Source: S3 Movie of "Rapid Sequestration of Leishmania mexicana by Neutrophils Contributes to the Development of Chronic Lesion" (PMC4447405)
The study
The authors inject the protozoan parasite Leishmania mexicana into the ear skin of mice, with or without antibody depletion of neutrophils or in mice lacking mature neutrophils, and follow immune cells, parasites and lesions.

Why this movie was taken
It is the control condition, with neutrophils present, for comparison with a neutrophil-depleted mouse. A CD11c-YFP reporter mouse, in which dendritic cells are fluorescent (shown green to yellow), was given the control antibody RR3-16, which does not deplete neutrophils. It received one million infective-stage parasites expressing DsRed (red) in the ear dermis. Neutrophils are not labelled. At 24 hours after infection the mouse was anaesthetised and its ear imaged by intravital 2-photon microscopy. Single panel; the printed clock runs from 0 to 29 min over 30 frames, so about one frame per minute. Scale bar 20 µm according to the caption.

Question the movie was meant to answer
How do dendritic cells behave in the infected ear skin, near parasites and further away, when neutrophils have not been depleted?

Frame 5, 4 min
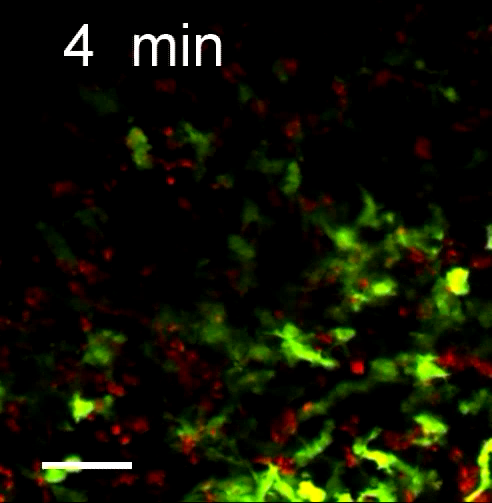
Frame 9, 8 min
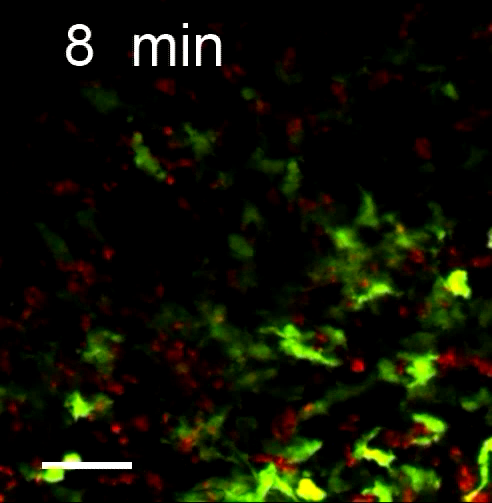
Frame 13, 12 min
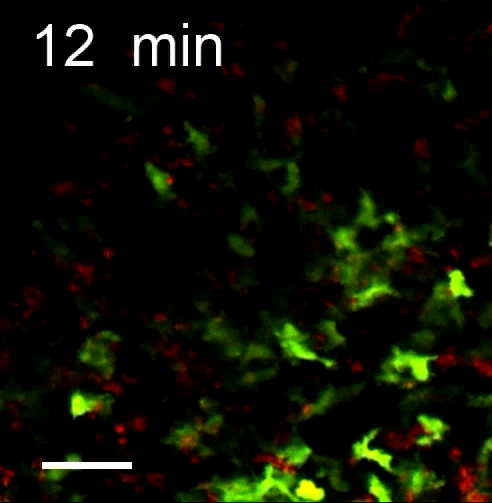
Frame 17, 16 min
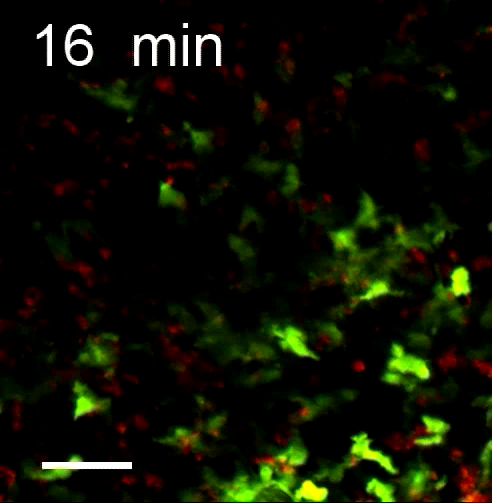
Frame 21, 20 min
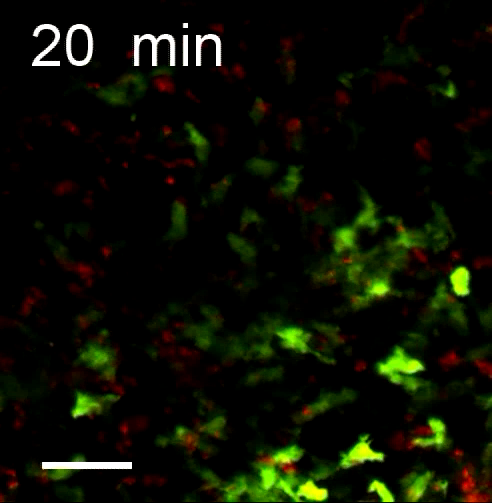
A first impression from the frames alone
A DsRed spot ringed by two dendritic cells leaves through the gap and travels without YFP. Seen: two YFP cells frame a small DsRed spot from about 5 to 11 min. At 12 min it is at their lower edge, and it then moves away at roughly 1 µm/min while most DsRed spots stay put. Known: neutrophils and monocytes carry Leishmania in skin, and promastigotes can swim. Inference: an unlabelled phagocyte may be pulling parasites away from dendritic cells, which would be a direct way for neutrophils to limit dendritic-cell uptake. Passive displacement by the closing cells explains the exit less well once the spot keeps moving.

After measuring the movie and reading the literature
Parasite leaves a gap between two dendritic cells
In infected mouse skin, one of 180 tracked parasite spots leaves a gap between two dendritic cells and travels on without dendritic-cell label, but what carries it cannot be seen, and at least as many spots in the same movie move towards dendritic cells as away from them.

What is seen. In this neutrophil-sufficient ear one DsRed spot, 1 of 180 tracks, lies in the gap between a bright star-shaped dendritic cell and its dimmer neighbour, reaches their lower edge at 12 min and moves on below them. After removal of YFP bleed-through it can be followed from frame 9 to about frame 24. Size is constant, brightness similar through the exit, and local YFP then falls almost to background. It covers 9.1 um in 9 min by the printed bar. An unsupervised tracker ranked it second of 180 for directed movement, beyond all frame-shuffled controls, and a count of contact changes gave one exit, this one, against none in 12 shuffles. Drift is negligible. Frames 6-8 and a possible identity swap at frames 13-14 are the weak points.

Scale. Fig 5D shows the same field with a 100 um bar that does not fit the movie's 20 um bar. The long DC track agrees with the figure, so true speed may be about 2.5 um/min (inference).

What is not tested. The carrier is not labelled and there is no depth. The spot moves down while the bright cell moves left, so dragging by that cell is unlikely. Because most infected cells at 24 h are neutrophils in control mice (Fig 3D), an unlabelled phagocyte is the best reading, about 55%. The available substitute test was neutral: where LyzM-GFP is labelled (S1), two travelling spots rank 7th and 14th of 20 for GFP, no more than still spots, and LyzM-GFP is not specific to neutrophils.

The claim that carriers pull parasites away from dendritic cells has the count against it. S3 has one exit and one automatic entry, plus a fast YFP-negative spot that travels to a dim dendritic cell and merges with it. S4, depleted, shows no exits and no entries, but crowding makes it a weak comparison, so no effect of neutrophils can be claimed.

Paper and literature. The paper tracks only dendritic cells and plots parasites as static dots. The nearest paper opened, PMC2583051, films dendritic cells capturing moving parasites and finds uptake unchanged by neutrophil depletion; PMC3280984 has dendritic cells capturing infected neutrophils. What remains new is a single exit by an unknown carrier. Labelled neutrophils and monocytes in 3D at 10-15 s, counting entries and exits, would decide.

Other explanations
(1) Two different parasites at different depths, one lost under the closing YFP cells and one revealed below: about 18%. For: projected single view, 1-min sampling, faint earlier spot near (412,401). Against: similar brightness and size through frames 12-14, never two bright spots at once, ordered positions, 0 exits in 12 shuffles. (2) Passive squeezing out as the sole cause: about 10%. For: exit coincides with closure of the gap (frames 12-15). Against: further travel to frame 21 in a direction across the DC's own movement. It may have helped the exit; movement of unlabelled tissue is not excluded. (3) Carried in a YFP-dim dendritic or monocyte-derived cell below display threshold: about 9%. For: a dim YFP cell borders the path in frames 14-17 (G 9-16). Against: G 2-9 in frames 18-24. (4) Free promastigote: about 6%. Against: compact spot, slow steady pace at 24 h (flagellar swimming is much faster, established knowledge); slow wriggling in matrix not excluded. (5) Drift, bleed-through or compression: about 2%.

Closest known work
Nearest: PMC2583051 (opened, passages): two-photon movies of CD11c-YFP skin DCs pursuing and capturing moving DsRed L. major; uptake unchanged by neutrophil depletion. Same reporters and tissue; opposite outcome and earlier after infection. What is left as new is one exit between two DCs at 24 h in L. mexicana, carrier unknown. PMC4447405 (source, passages and figures opened): parasites mostly inside neutrophils at 24 h; no parasite tracks. PMC3280984 (opened, passages): skin DCs capture infected neutrophils, so a neutrophil carrier often brings parasites INTO DCs. PMC7660907 (opened, passages): intravital imaging of infected neutrophils and handover to dermal macrophages at 24 h. PMC8302578 (opened, passages): neutrophil material in L. major-infected CD11c+ cells. PMC10443809 (opened, passages): direct cell-to-cell transfer with no detectable extracellular phase, later in infection. PMC8172142 (review, opened, passages): no such exit in the passages read. PMC6211768 (abstract only): transmission among CD11c+ monocytes.

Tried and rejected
Upper-left pair of YFP cells as the location: the red spot there does not move. Loose tracking of S1 and S2: 38 and 4 apparent mobile spots, but shuffles give about 27 and 11, so dropped. In S3, 7 tracks pass 5 um in 7 min against 2.4 by chance; only two exceed every shuffle. S4: 2 against 6.1 by chance. My earlier reading that travelling S1 spots favour GFP was rejected: ranks 7 and 14 of 20. Dark void as a hidden-cell outline: mostly open, uninformative. Automatic neutrophil size as a scale check failed because blobs fragment. The automatic entry (454,444) to (438,476) was not checked by eye in close-up and its 7-min displacement (5.9 um) is within the shuffled range.

